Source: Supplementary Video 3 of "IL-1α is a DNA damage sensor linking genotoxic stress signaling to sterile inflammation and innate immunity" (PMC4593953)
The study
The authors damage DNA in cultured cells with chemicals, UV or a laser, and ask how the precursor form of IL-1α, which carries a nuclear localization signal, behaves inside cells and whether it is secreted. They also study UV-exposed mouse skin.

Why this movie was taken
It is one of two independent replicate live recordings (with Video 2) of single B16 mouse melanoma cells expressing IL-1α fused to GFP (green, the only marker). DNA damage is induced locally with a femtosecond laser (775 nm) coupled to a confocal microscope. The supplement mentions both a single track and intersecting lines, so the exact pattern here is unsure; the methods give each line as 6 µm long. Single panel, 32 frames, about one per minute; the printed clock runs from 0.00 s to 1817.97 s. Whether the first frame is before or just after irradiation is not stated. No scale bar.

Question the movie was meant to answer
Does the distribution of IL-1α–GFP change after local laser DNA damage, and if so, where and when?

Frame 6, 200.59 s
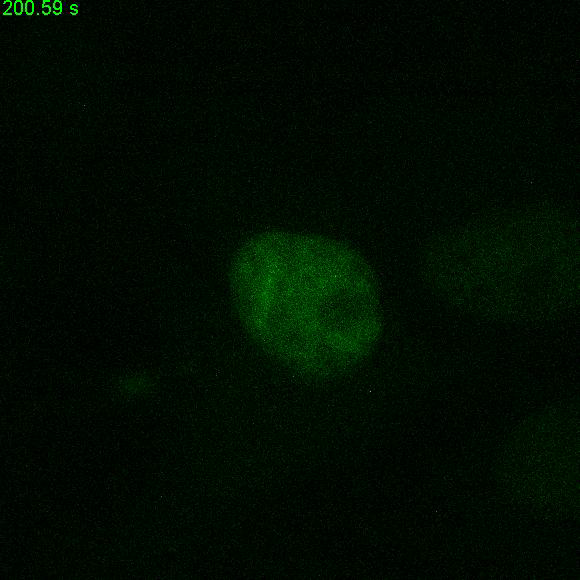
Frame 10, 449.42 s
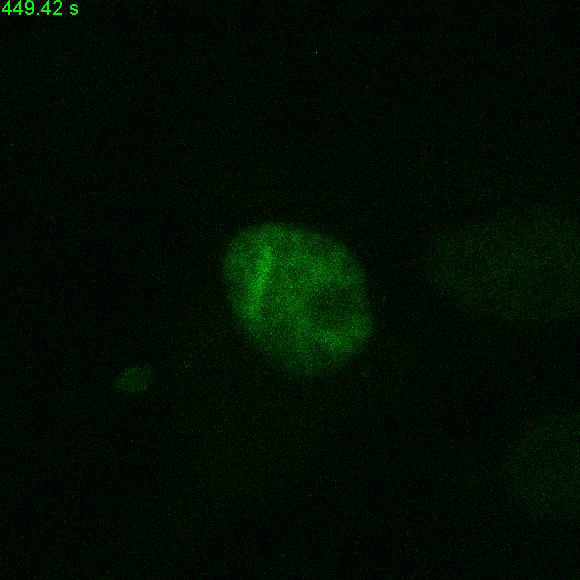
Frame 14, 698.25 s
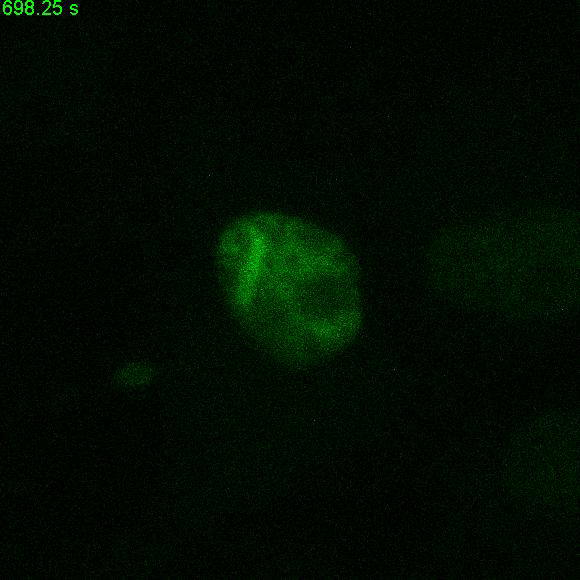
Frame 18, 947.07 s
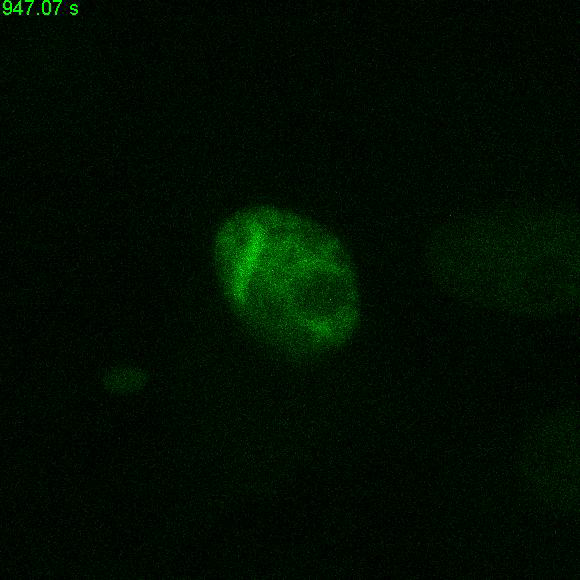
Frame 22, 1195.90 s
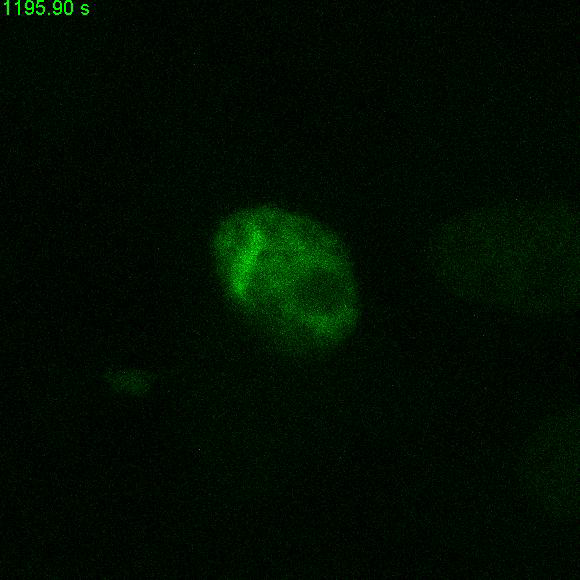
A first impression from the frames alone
IL-1α–GFP gathers slowly at one laser track and stays to 30 min without clear release. Frames: a narrow straight line is faint at 76 s, clear by 200 s, near its plateau by about 950 s, and still present at 1818 s. It moves with the drifting nucleus. The notes put the half-time at about 4 min. Inference: the free pool mixes within seconds after the presumed pulse, so diffusion cannot set this pace. Binding sites must be created or exposed over minutes and then last, which suggests a later chromatin state or a long-resident partner rather than the breaks themselves. A cytokine precursor behaving like a late, durable lesion component is unusual. The background expects a possible redistribution but does not explain the pace or the persistence.

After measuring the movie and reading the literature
Cytokine precursor slowly marks laser-damaged DNA and stays
In two of two filmed melanoma cells, a fluorescent form of the cytokine IL-1α collected over several minutes on a line of laser-damaged DNA and was still there at half an hour, and the paper itself already plots this for the first 15 minutes.

Two of two laser-hit nuclei gather IL-1α-GFP on a line and hold it for half an hour. What could not be tested comes first: there is no GFP-only or NLS-GFP control, no bleaching of the track, no inhibitor and no second marker. Cause, partner and residence time therefore stay open.

In this movie frame 1 precedes damage; frame 2 is blank, stamped 10.41 s; and by frame 3 the target nucleus has lost half its light while its neighbour has not. The line is doubtful in frame 3, where 1 to 3 of 100 sham lines equal it, and clear from frame 4, where none do. Track over distant nucleoplasm climbs to 2.6 times its pre-laser value, and track over flanks to about 1.7. The sister movie reaches 2.25 and 1.62.

The quoted half-time of 4 min is right against the flanks (3.9 min) but not against the rest of the nucleus (7.3 min), where the signal is still creeping up after 947 s. 'Plateau' depends on the reference.

The interpretation is partly supported. The bleach was nearly even with distance from the line, so IL-1α-GFP probably mixes within seconds, as published FRAP reports. Slow appearance or opening of binding sites then best explains a rise over minutes. But that sites differ from breaks, or that molecules stay long, is not shown. Two measurements complicate the reader's account. The nucleus refills while its cytoplasm empties, raising the absolute signal. And texture away from the line rises in 2 of 2 irradiated and 0 of 2 neighbour nuclei, so the line may sit on a wider reaction; yet part of that pattern predates damage, and focus or shrinkage may contribute.

The source paper already owns the main result. Its text gives 5 to 10 min, Fig. 1e plots ten cells rising and holding to 15 min, and the authors liken the pace to HDAC1 and HDAC2. Overlap with γH2AX, CPD and HDAC-1 is shown in fixed cells. Supplementary Figs 1-4 add no laser kinetics. Fig. 1e's mean rise of about 13% is much smaller than either movie's local contrast, unexplained here. A later group saw no clear endogenous IL-1α/γH2AX foci after etoposide in U2OS, so I claim nothing beyond these two GFP-expressing B16 cells.

Left as new: persistence from 15 to 30 min in two nuclei. That is a modest extension of a reported finding, and the score is low.

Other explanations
1. Nucleus-wide chromatin rearrangement after a strong pulse, the line being its peak. For: noise-corrected texture away from the track rises from 0.08 to 0.13 here and from 0.05 to 0.13 in Video 2 (2 of 2 irradiated nuclei), while 0 of 2 neighbours rise (0.135 to 0.121; 0.085 to 0.075). Against: texture peaks near frame 18 here then eases (0.137 to 0.128); the pattern is partly already there before damage (correlation with the last bin 0.71 here, 0.50 in Video 2); focus and shrinkage could contribute; published IL-1α-GFP is no more heterochromatin-enriched than GFP. About 35% as contributor, 10% alone.
2. Nonspecific sticking of GFP or of any basic fusion to laser-altered nuclear material. For: no GFP-only control found, high live dose (1050 GW/cm2). Against: the paper's fixed cells overlap with γH2AX and CPD, which shows place, not specificity. About 15%, untested.
3. Laser-made fluorescence or Hoechst photoconversion (PMC6392149). Against: grows over minutes, near nil at 14 s; no Hoechst described for live runs. Under 3%.
4. Refilling or bleach recovery alone. Cannot give a 1.65-2.6-fold local ratio here. Under 3%.
5. Focus drift or shrinkage. May inflate the nucleus-wide ratio; the flank ratio survives against shams. Under 3% as cause.

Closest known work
Nearest: PMC4593953 (source, opened): same construct, cells, laser, slow rise and hold to 15 min in 10 cells. Left as new: only visible persistence from 15 to 30 min, n = 2 of 2 nuclei.
PMC7181607 (opened, passages): cites the source; IL-1α-p53 nuclear proximity rises after etoposide, but no recognizable endogenous IL-1α/γH2AX foci in U2OS. Speaks against wide generality; no laser, different cell.
PMC6092330 (opened, passages): IL-1α-GFP very mobile, no damage.
PMC6392149 (opened, passages): Hoechst artefact; differs in dye and speed.
PMC4756852 (opened, passages): near-infrared femtosecond damage and dose-dependent factor recruitment (abstract); not IL-1α.
HDAC1/2 recruitment paper cited by the source: not found, not opened.

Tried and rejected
Sham lines: track stands out from frame 4; frame 3 equivocal. The first sham set allowed overlap with the track's halo and had a looser margin. Saturation: none in main (maximum 244); Video 2 reaches 255 in late frames while the segmented object was the neighbour, so clipping of the target was not separately excluded. Noise as the source of texture: rejected by cross-frame covariance. Diffusion limit: rejected by even bleach with distance, with the stated limits. Sustained release: not seen. Segmentation in Video 2 jumped to the neighbour from frame 16; registered data used instead. The single-exponential fit of Video 2 nucleoplasm failed and is not used. Neighbours are cut by the frame edge and Video 2's enters during the movie, so they are imperfect controls.

